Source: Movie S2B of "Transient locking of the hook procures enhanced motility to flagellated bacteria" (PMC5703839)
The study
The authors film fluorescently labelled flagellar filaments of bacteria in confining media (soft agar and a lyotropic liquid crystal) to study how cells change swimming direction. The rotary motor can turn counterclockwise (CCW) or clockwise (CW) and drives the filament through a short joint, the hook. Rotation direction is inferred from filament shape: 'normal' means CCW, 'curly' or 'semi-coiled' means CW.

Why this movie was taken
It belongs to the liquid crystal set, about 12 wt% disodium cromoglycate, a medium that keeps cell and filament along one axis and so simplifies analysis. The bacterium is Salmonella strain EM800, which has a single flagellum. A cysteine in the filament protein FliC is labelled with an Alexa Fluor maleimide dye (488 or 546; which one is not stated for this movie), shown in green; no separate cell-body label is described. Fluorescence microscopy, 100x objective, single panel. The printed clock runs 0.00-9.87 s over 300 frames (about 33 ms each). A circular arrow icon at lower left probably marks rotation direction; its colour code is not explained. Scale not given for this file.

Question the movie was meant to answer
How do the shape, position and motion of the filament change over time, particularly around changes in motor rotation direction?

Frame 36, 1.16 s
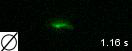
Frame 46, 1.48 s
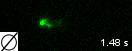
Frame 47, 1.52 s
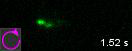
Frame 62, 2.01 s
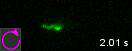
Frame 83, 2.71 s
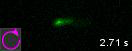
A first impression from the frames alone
Cell reverses its course by folding the filament to the other side of its base, without turning the body. Seen: the filament arches into an open C (1.39 s), gathers on the far side of the end that led the first run, then runs the opposite way. At 4.55-4.72 s it folds back and the cell later runs in its original direction. Both travel reversals follow a fold, and the long axis barely turns. Established: a single-flagellum cell has no bundle to open, and the hook is flexible. Inference: relocating the filament about a bent hook replaces the tumble as a way to reverse in a confining medium.

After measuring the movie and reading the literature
Bacterium reverses by flipping its single flagellum over
In a confining liquid crystal, all four reversals examined (three bacteria) came right after the single tail folded over its attachment point to the other side, and in the one cell where the body could be judged it did not turn; the source paper itself reports this.

A bacterium with one flagellum has no bundle to scatter, so how it reverses along a single line is a fair question. The first reader saw the filament fold across its base before each reversal. The pixels bear this out, and the source paper already reports it.

Limits first. The hook cannot be seen, the body is not labelled, and the 'no rotation' icon is the authors' own reading. The cause of the fold is therefore untested here.

In this movie 2 of 2 reversals follow a fold, in frames 36-46 and 139-143. S2A and S2C add one each, making 4 of 4 in three cells. Four switches or stops without a full fold gave no reversal: one here at frame 265, one in S2C, one each in S3A and S4A.

Each fold turns about one end of the filament: 51.5 before and 51-54 after in the first, 98-101 and 94-96 in the second. In S2A and S2C the match is looser, within about 8 pixels. Between folds the axis stays within about 8 degrees of horizontal.

A faint glow tests whether the body turned. It lies right of the filament in the rightward run (7.7 against -0.2 on the left) and on neither side in the long leftward run (0.7 and 0.5). A turned body would have shown glow on the left. The simplest reading is that the body stays right of the base. This rests on one cell, and the first run is less clear (right 1.8, left 0.7). The test could not be made in S2A or S2C. Filament shortening alone did not separate folds from other frames.

The paper describes this sequence, draws the body unturned in Fig. 5A, cites S2B with Fig. 3 and counts 67 reversals in 146 switches. The CW-dominant order here matches its supplementary atypical case. The 2 of 3 switches that folded fit its 'required but not sufficient' statement.

The interpretation is partly supported. Relocation about the base is sound. The authors argue for a locked, rigid hook turned by the motor, not merely a flexible bent one; a polymorphic bend remains a live rival. That relocation replaces the tumble is untested. Relatives are known in swarming E. coli and Pseudomonas putida. Wrapping round the body is possible but unresolved. Interest as a discovery is low.

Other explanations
1) Body turns end over end: would put glow ahead on the left in run 3; left is 0.5 against 7.7 ahead in run 2. About 5%, one cell, unlabelled body.
2) Polymorphic bend propagating from the base throws the filament over without hook locking. For: folds go with shape change. Against, from the paper only: 65 of 146 switches gave a continuous run, and turns reach 180-360 degrees. In these movies, switches at main 265 and S4A 43-44 change rotation without a fold. Not excluded; about 30%.
3) Passive hydrodynamic flip or buckling: Fig. S2 flips need other filaments pushing the body and no switch; rolling in cheY-deleted E. coli needs no switch. About 5-10%.
4) Artefact (drift, splice, repeated frames): against, minimum frame difference 1.9 grey levels, continuous kymograph, two opposite folds. About 1%.

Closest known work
PMC5703839 (opened): the source; same finding and movie. Differs only in arguing for a locked rigid hook.
PMC7326100 (opened, passages): E. coli reverse when filaments roll to the other end of the body; multi-flagellated, no motor switch.
PMC5711944 (opened, passages): P. putida polar bundle bends near its attachment, wraps round the body and unfolds to push; different organism, and polar tuft.
PMC6158295, PMC12820085, PMC7522084 (search abstracts only): H. suis extended/wrapped bundles; wrapping in one-micrometre passages; forward-backward swimming in an E. coli K-12 strain.
Left as new: nothing in the observation given.

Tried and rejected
Bounding-box ends failed in the main movie's green-icon frames (xmin 2-5); remasked in a check. In a check the masks for S2A, S3A, S4A and parts of S2C still admitted overlay, so their end positions and glow there are not used; S2C frames 61-85 are clean, S2A numbers come from a check, and S3A and S4A rest on kymographs and frames. S2C glow of 16-44 at right (n=1-5) is overlay, discarded. Filament shortening as a fold detector rejected. A slow-down and brightening near x=57-62 recurs on three passes, perhaps a local defect; not followed up. No pixel scale, so speeds are in px/s.

